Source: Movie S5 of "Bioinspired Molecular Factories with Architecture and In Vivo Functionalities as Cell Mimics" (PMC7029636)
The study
The authors load cultured human HepG2 liver carcinoma cells with artificial cargoes, then add a vesiculation buffer that makes the plasma membrane bud off giant plasma membrane vesicles (GPMVs, roughly 2-20 µm), and examine what these contain and how they behave.

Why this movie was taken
It is part of the work on polymersomes, hollow polymer vesicles about 190 nm across, as candidate internal compartments. The HepG2 cells overexpress the membrane protein Lck-GFP (green, marks membranes of cells and GPMVs) and were incubated with polymersomes filled with the dye sulforhodamine B (SRB, red). Confocal microscopy, one merged panel. Scale bar 25 µm. The frame interval and total duration are not given.

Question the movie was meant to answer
Where is the polymersome signal relative to the cells and GPMVs, and does it move over time, and if so how?

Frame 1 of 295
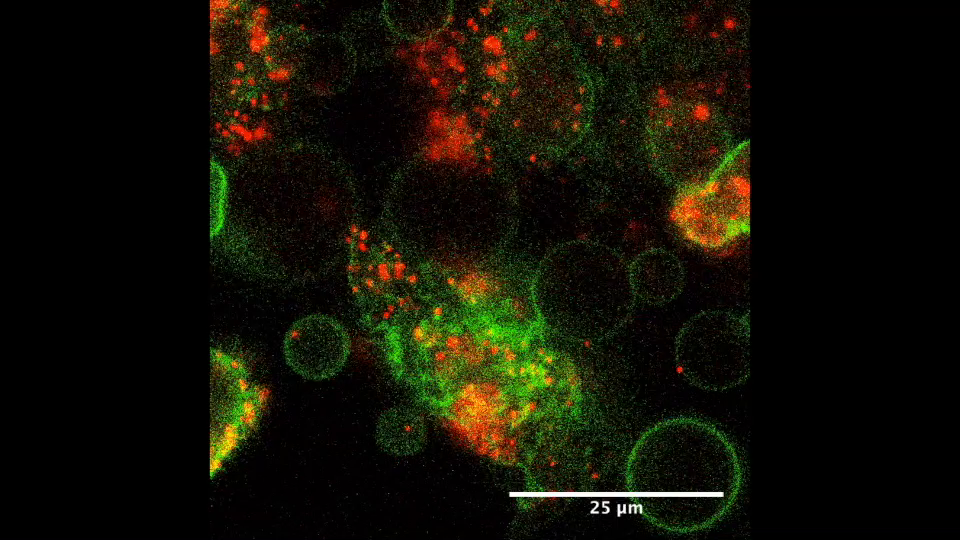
HepG2 cells have been turned into a source of cell mimics: vesiculation buffer is thought to loosen the plasma membrane from the actin cortex, and pressure inflates it into blebs that can pinch off as GPMVs carrying some cytoplasm (PMC10934252). Lck-GFP, held in the inner membrane leaflet by lipid anchors, travels with that membrane. The cells had first taken up SRB-filled polymersomes, probably by endocytosis. Whether such particles stay in endosomes or escape depends on the polymer and cell, so cargo may enter a bleb bare or still wrapped in host membrane.

Vesiculation is already well advanced here. Round vesicles from about 6 to more than 15 µm across, outlined by thin Lck-GFP rims, sit against and between cell bodies; one plane cannot show which are still attached. Most SRB stays in the cell bodies, as puncta and larger masses among Lck-GFP-rich membranes, which fits cargo held in endosomes or clustered after release. Most GPMVs look nearly empty, but the one in the close-up holds a single spot just inside its rim, a smaller one has a spot within its outline, and another has one at its edge, possibly outside. Polymersomes of 190 nm are below the resolution limit, so a spot could be one, a cluster or a loaded endosome. The coming frames should show whether these spots diffuse freely, stay tethered to membrane or remain trapped.

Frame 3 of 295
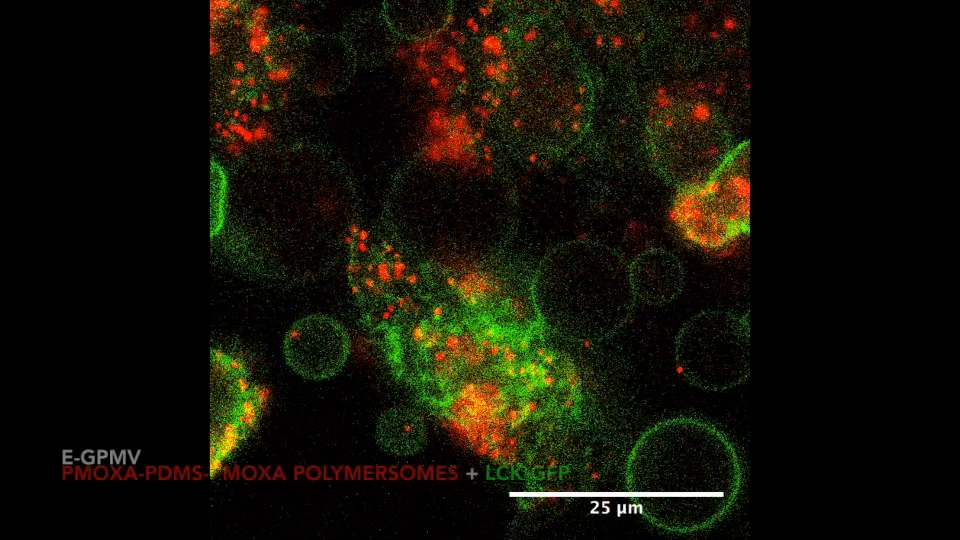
The cells and GPMVs show no change: every Lck-GFP rim and SRB spot holds its place, including the spot just inside the rim of the close-up GPMV. This does not yet show tethering, because even the background speckle looks the same, so a single image is probably being held while the title appears.

The title does identify the cargo as PMOXA-PDMS-PMOXA polymersomes, whose hydrophobic PDMS core lies between hydrophilic PMOXA layers. In HeLa cells, enzyme-loaded polymersomes of this polymer stayed intact as puncta and after 24 h no longer overlapped early endosomes or lysosomes, which was read as endosomal escape (PMC5859287). Polymersomes could therefore survive uptake and vesiculation with their dye inside, and the cell-body puncta here need not be endosomes. Dye released within an intact endosome would look similar, however, so the spots alone do not prove that the polymersomes are whole.

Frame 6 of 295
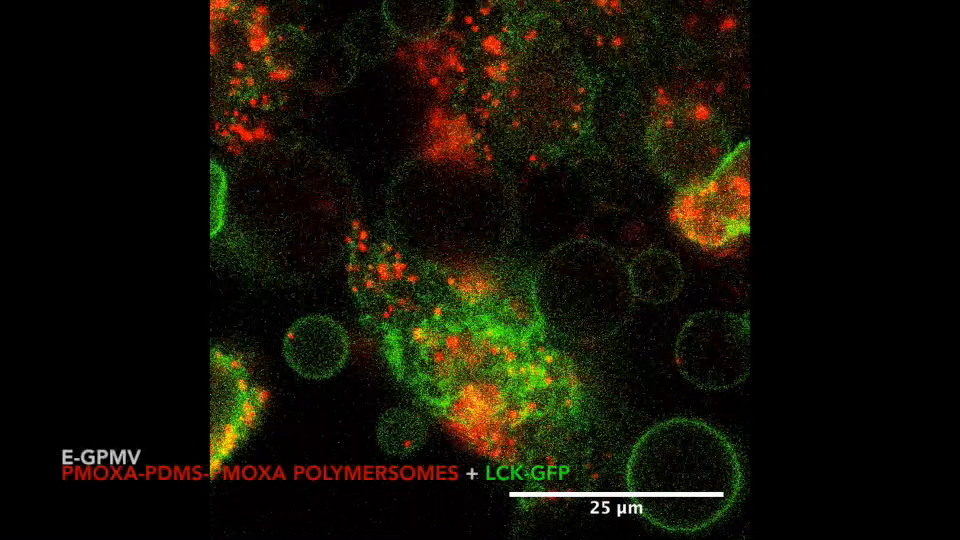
SRB cargo in the GPMVs is mobile, while most cargo in the cell bodies stays put. Once the held image gives way to a new scan, the spot in the smaller GPMV has shifted about 1.8 µm but remains within its Lck-GFP outline. The spot in the close-up GPMV has moved about half a micrometre, up to the rim. The spot at the edge of a third vesicle has shifted and dimmed, and one beside a large GPMV has vanished, probably by leaving the focal plane.

The two enclosed spots move in different directions while their vesicles barely shift, which argues against stage drift and suggests Brownian motion, although one step cannot exclude rotation of a vesicle carrying a bound spot. GPMV membranes lack an underlying cytoskeleton (PMC10934252), so cargo inside or on a fluid membrane could wander. In the cell bodies, crowding, remaining cytoskeleton and possibly endosomal membranes probably hold the puncta.

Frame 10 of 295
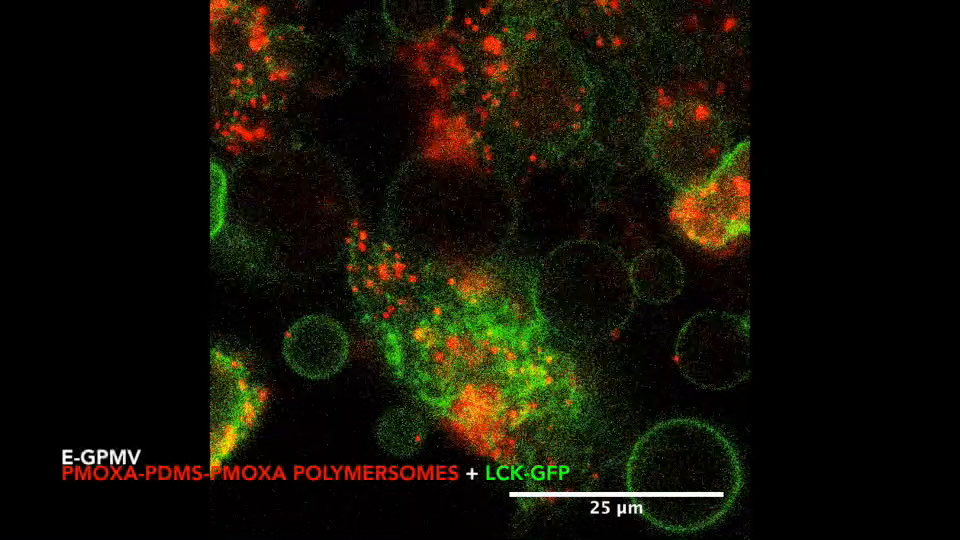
The SRB cargo takes another step and the two GPMVs now behave differently. In the smaller one the spot travels about 1.3 µm toward the side of the vesicle but stays within its faint Lck-GFP outline, a second large step while the vesicle hardly moves. That fits cargo free to move either in a fluid lumen or over a fluid membrane. In the close-up GPMV the spot shifts only about half a micrometre and now lies on the rim, so it may be loosely bound to the membrane, or simply near it by chance.

The spot at the edge of the third vesicle brightens again, and one reappears beside a large GPMV, as expected if particles drift in and out of the focal plane. Puncta in the cell bodies stay put, supporting confinement there.

The earlier stillness need not come from the title: these scans also repeat for several movie frames, so step sizes alone give no diffusion rate.

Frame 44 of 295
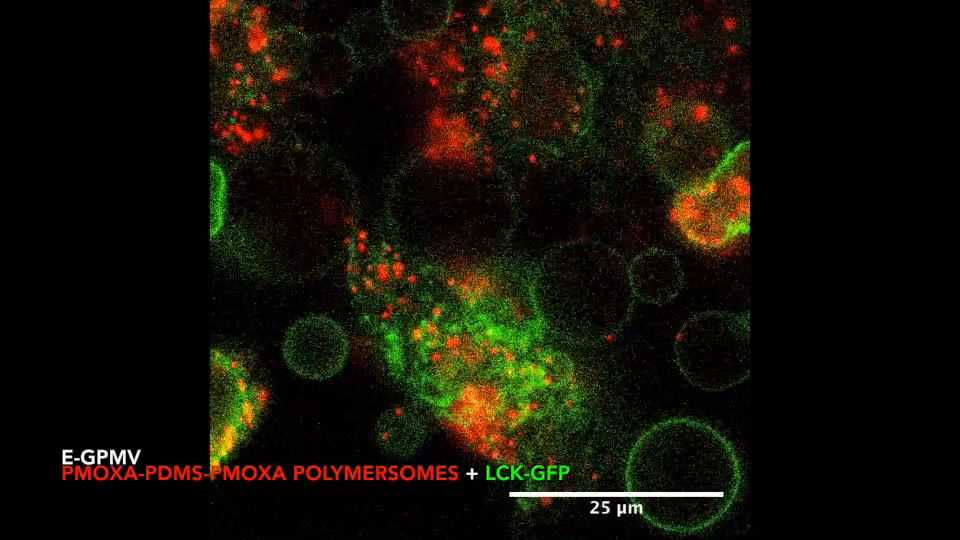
SRB cargo now runs along the rim of a large GPMV, while the small one holds at least two cargoes that move independently. On the roughly 12 µm vesicle beside the central cell, one spot hovers at the upper right of the Lck-GFP rim until about frame 36, and another, first seen at the lower right, steps back and forth and then about 3.5 µm toward the bottom. Both always lie within about half a micrometre of the rim and never cross the interior, as expected for particles loosely held on a fluid membrane.

In the small GPMV, none is in focus for a moment, then two spots wander from the right side through the centre and top to the left. Their separation goes from about 2.3 to 1.3 to 3.2 µm, so rotation of a vesicle carrying fixed spots cannot explain it. They are bright over the disc but dimmer at its border or just beyond it, so they may follow membrane that curves out of focus. Earlier steps may have mixed two particles.

The close-up GPMV loses its spot, regains a dim one on the upper left rim near frame 27, and loses it again. On the third vesicle, a spot returns to the rim and climbs to about 2.6 µm from its frame 10 position. Most cell-body puncta keep their places.

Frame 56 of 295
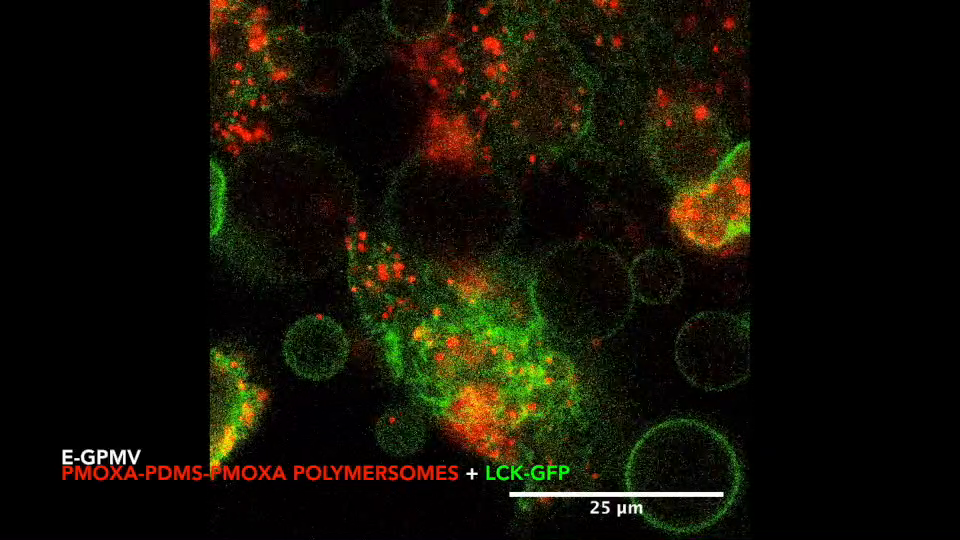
Cargo in the GPMVs keeps moving through three dimensions, so its number per vesicle looks different from scan to scan. The small GPMV first shows three SRB spots, one near the top and two close together at the left edge, then only one, lying between the earlier positions. It may carry three cargoes, although a particle that moved while it was being scanned could look double. The missing ones have probably left the focal plane; escape cannot be excluded.

A spot also reappears at the rim of the close-up GPMV, the roughly 7.5 µm one beside the central cell. It sits too close to the membrane to tell an inside particle from one outside, so it is not evidence of entry. On the roughly 12 µm vesicle, the spot at the bottom of the rim moves about 1.7 µm farther along it and dims, continuing the apparent slide along the membrane, though nearby diffusion or a different particle would look alike. The third vesicle's rim spot is gone, so it has either detached or slid out of focus.

Most cell-body puncta hold their places, consistent with continued confinement.

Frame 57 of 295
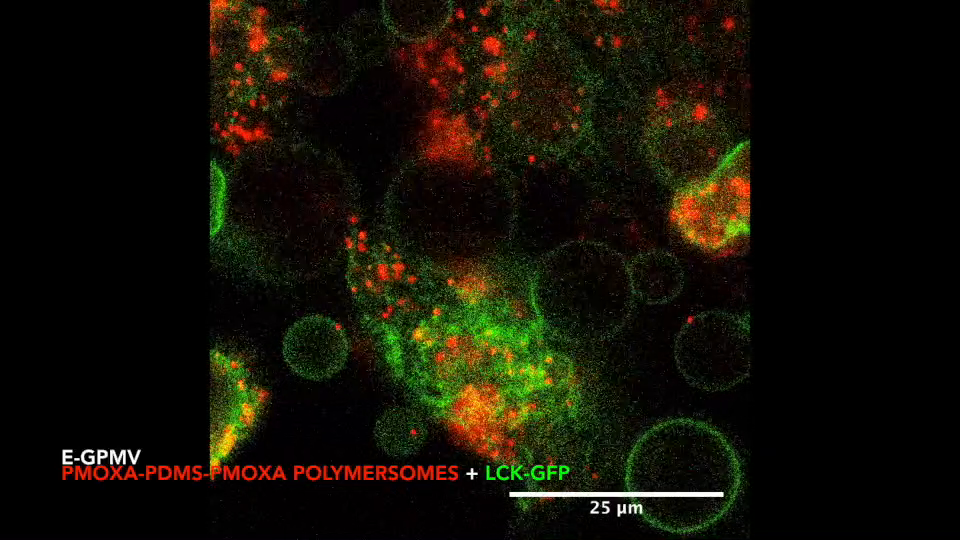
GPMV cargo keeps moving while cargo in the cell bodies stays put, and a second GPMV now hints at movement along its membrane. On the roughly 7.5 µm GPMV, the SRB spot has gone about 2.4 µm around the Lck-GFP rim, yet remains about the same distance from the vesicle's centre. A loosely bound particle sliding over a fluid membrane would do this, as would one carried by vesicle rotation, which a uniform rim cannot reveal. Two scans do not exclude a free particle, or a different one, lying near the rim by chance, and its side of the membrane is still unresolved.

In the small GPMV, the one visible spot lies about 2.9 µm from the previous one, inside the outline, so either that particle diffused or its partner came into focus. The third vesicle, roughly 9 µm across, regains a spot on its rim, some 2.5 µm beyond where one was last seen, while the dim one on the roughly 12 µm vesicle disappears, as expected if particles cross the focal plane.

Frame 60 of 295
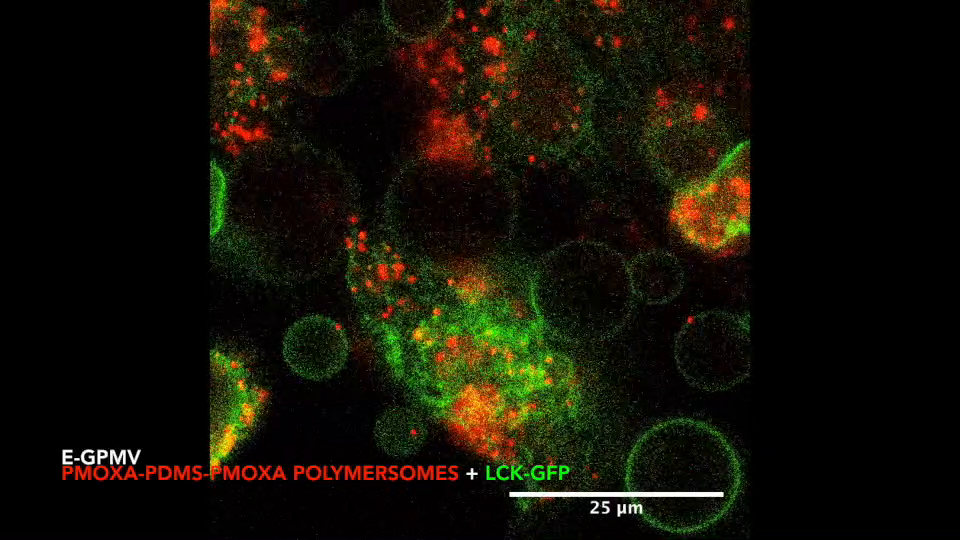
The cells, GPMVs and SRB cargo do not visibly change. The spot on the rim of the roughly 7.5 µm GPMV, the one inside the small GPMV and the puncta in the cell bodies all keep their positions, but the background speckle also repeats, so this is the same scan held over several frames. The rim spot's stillness is therefore not evidence that it has bound the membrane.

The held scan does allow a look at the small GPMV. Its Lck-GFP forms an even, hazy disc rather than the crisp rim of the large vesicle near the scale bar, so the focal plane probably grazes its upper or lower membrane, although some fluorescent protein in the lumen could look similar. Two particles moving independently over that membrane would stay bright across the disc and dim where it curves away at the border, which is the pattern its spots have shown.

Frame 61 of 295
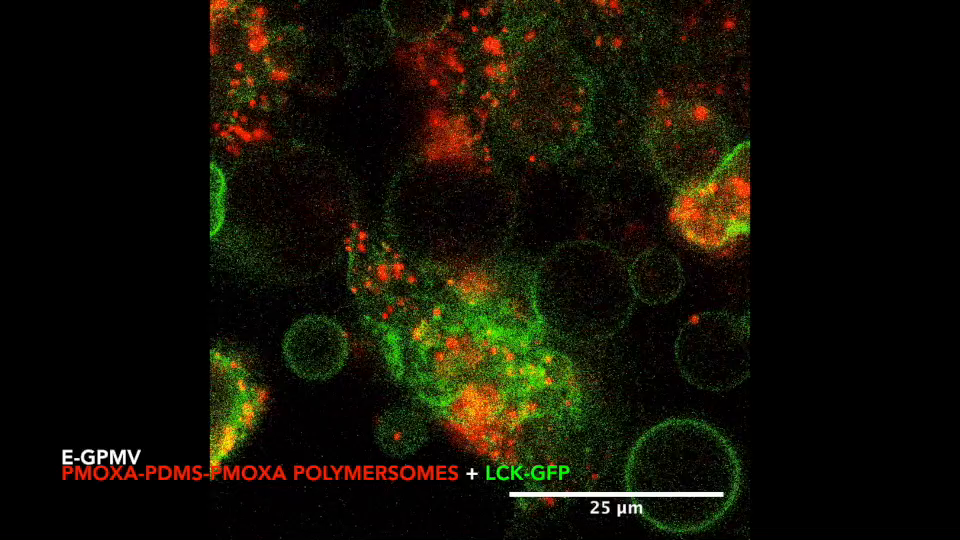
A new scan shows SRB cargo still moving at the GPMVs while most puncta in the cell bodies hold their places, so the contrast between mobile and confined cargo persists. On the roughly 7.5 µm GPMV, the rim spot shifts about another 1.4 µm around the vesicle, dims strongly and now lies about half a micrometre outside the Lck-GFP rim. It may be leaving the membrane on the outside, or following a part of the vesicle that bulges wider above or below the focal plane; dimming fits both. Its side of the membrane is still unresolved.

On the roughly 9 µm GPMV, the spot moves only about half a micrometre and stays at the rim, which could also reflect weak binding, though two scans are little evidence.

In the small GPMV, the bright spot lies about 2 µm nearer the centre, and a faint second spot shows at the opposite edge, just beyond the outline. Its partner may be coming back into focus, which would favour drift out of the focal plane over escape.

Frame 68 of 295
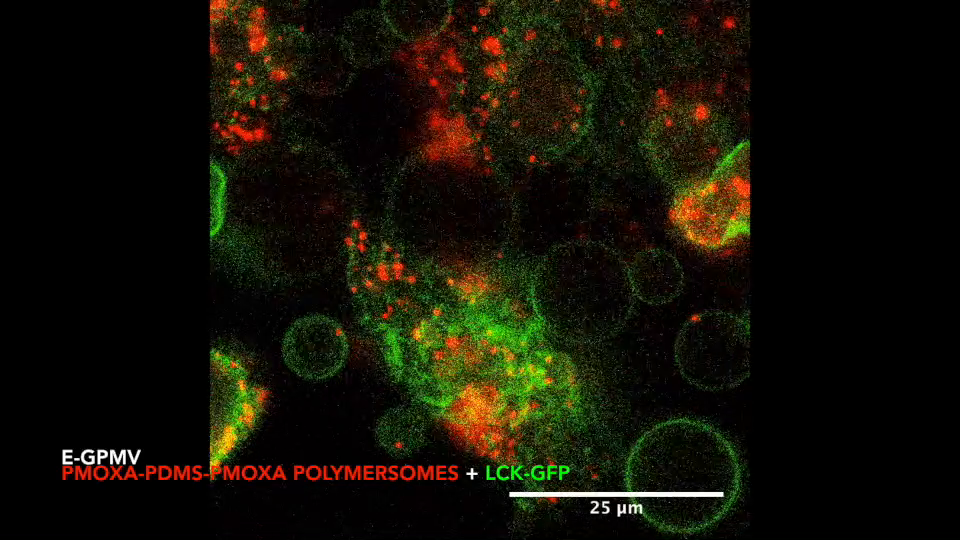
SRB cargo at the GPMVs moves again, and the spot on the roughly 7.5 µm vesicle returns to the membrane. It brightens again, so it has neither escaped nor stayed out of focus. It shifts about 1.1 µm and now sits slightly inside the Lck-GFP rim, after lying slightly outside it in the previous scan. A particle wobbling in and out of focus on a curved membrane would give both positions, so these small offsets, close to the resolution limit, do not tell which side it is on.

On the roughly 9 µm GPMV, the spot hardly moves and remains at the rim in this third scan, making weak attachment there more plausible, though still unproven. In the small GPMV, the bright spot steps about 1 µm toward the edge, while the faint second one is no longer visible, so its partner's return is unconfirmed.

Most cell-body puncta hold their places, and the later images repeat one scan, so their stillness adds no evidence of binding.

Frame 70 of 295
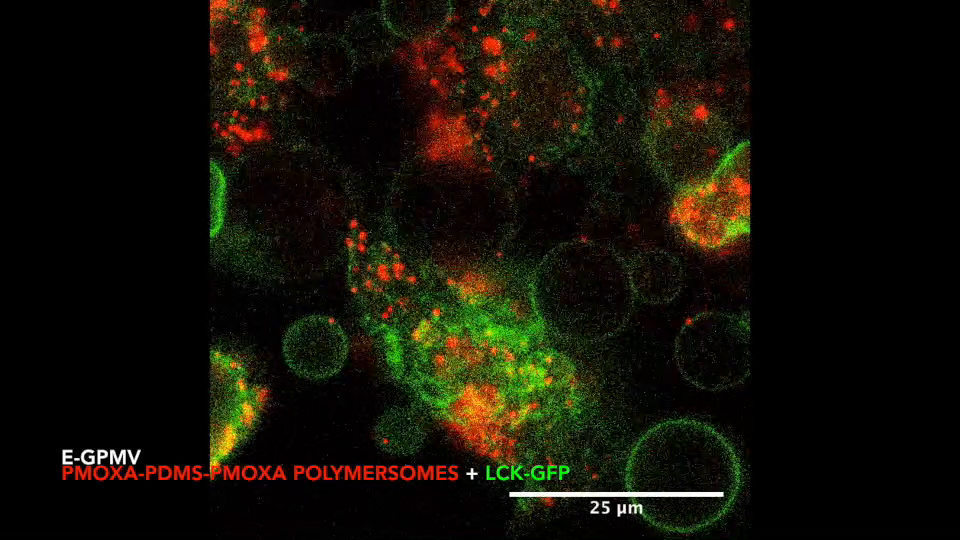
The SRB cargo at two GPMVs now travels along the membrane, which strengthens the case for loose, mobile attachment. On the roughly 7.5 µm vesicle, the spot moves about 1.5 µm around the Lck-GFP rim, its fifth position near that membrane. It now lies on the rim, or even slightly outside, so its side of the membrane stays open. On the roughly 9 µm vesicle, the spot shifts about 0.9 µm yet stays at the rim, so any binding there is not to a fixed site. A particle held on a fluid membrane would slide like this, but vesicle rotation could look the same.

In the small GPMV, the spot steps about 1.6 µm within the hazy outline. A dim spot also comes into focus at the top of the rim of the roughly 12 µm GPMV beside the central cell, with its side unresolved. The puncta in the cell bodies again mostly keep their places in this new scan, which supports confinement.

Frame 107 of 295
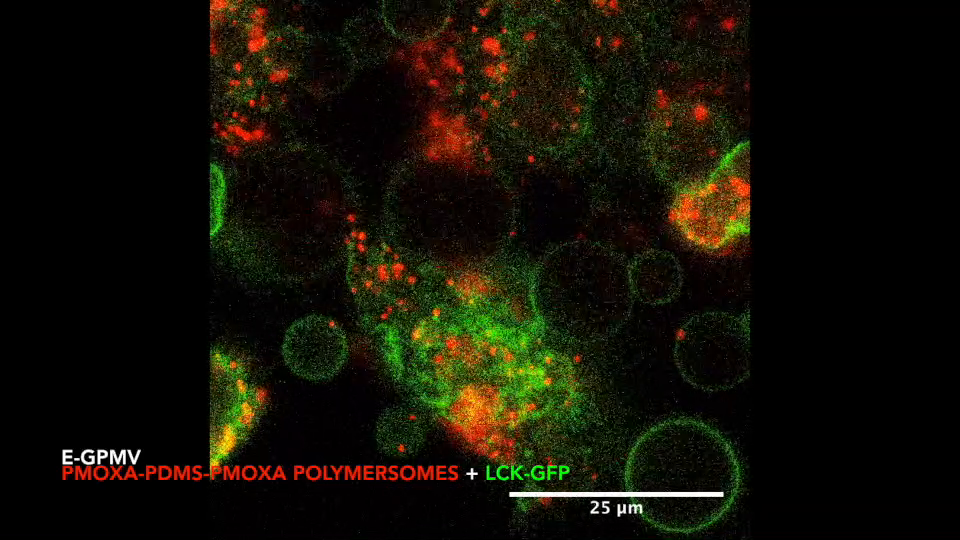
SRB cargo on the GPMVs behaves as if it slides over curved membrane, in and out of the focal plane. On the roughly 9 µm vesicle, the spot shifts along the rim, then from about frame 83 to 96 becomes a broad, dim haze well inside the Lck-GFP rim, and is compact again once back on the rim at frames 100-104. A particle in the lumen could come into sharp focus anywhere inside; this one blurs as soon as it leaves the rim, as expected if it climbs over the top or bottom of the vesicle. On the roughly 7.5 µm one, the spot slides toward the top, vanishes for a while, then reappears about 1 µm inside the rim, broadened, before sharpening at the rim.

The small GPMV again holds two cargoes that move independently. After both are briefly lost or at the edge, two spots lie about 4 µm apart, close through 3 µm to about 1.2 µm, and merge into one elongated spot near the centre before separating to about 4 µm again. The missing partner had therefore probably drifted out of focus, though a new arrival cannot be excluded.

Most cell-body puncta stay put, but one at the cell's tip swings by about 1 µm as if on a short tether.

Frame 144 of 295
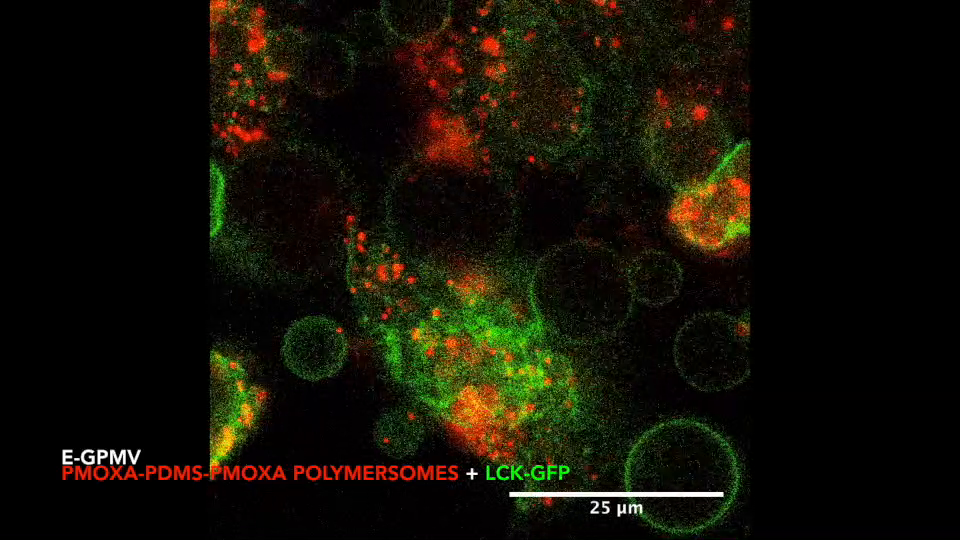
SRB cargo keeps sliding along GPMV membranes without settling, and the roughly 9 µm vesicle gives the longest excursion so far. Its spot is visible in every scan and runs about 100° around the Lck-GFP rim, some 8 µm, from the upper left over the top, where it dims, to the upper right and beyond, always about one radius from the centre. Such a continuous path favours a particle held on a fluid membrane over chance encounters, although vesicle rotation could still carry it.

Another spot moves about 5 µm down the left rim of the large GPMV above the central cell, then goes up and down by 1 to 4 µm close to the rim, and fades away. The roughly 7.5 µm vesicle shows a spot at or just outside its right edge from about frame 130. One particle passes about 2 µm outside the crisp-rimmed GPMV, so some mobile cargo is extracellular and rim spots need not be encapsulated.

The small GPMV shows two spots at first; one then fades at the border while the other wanders on, until both are bright again, favouring drift out of focus. Most cell-body puncta stay put.

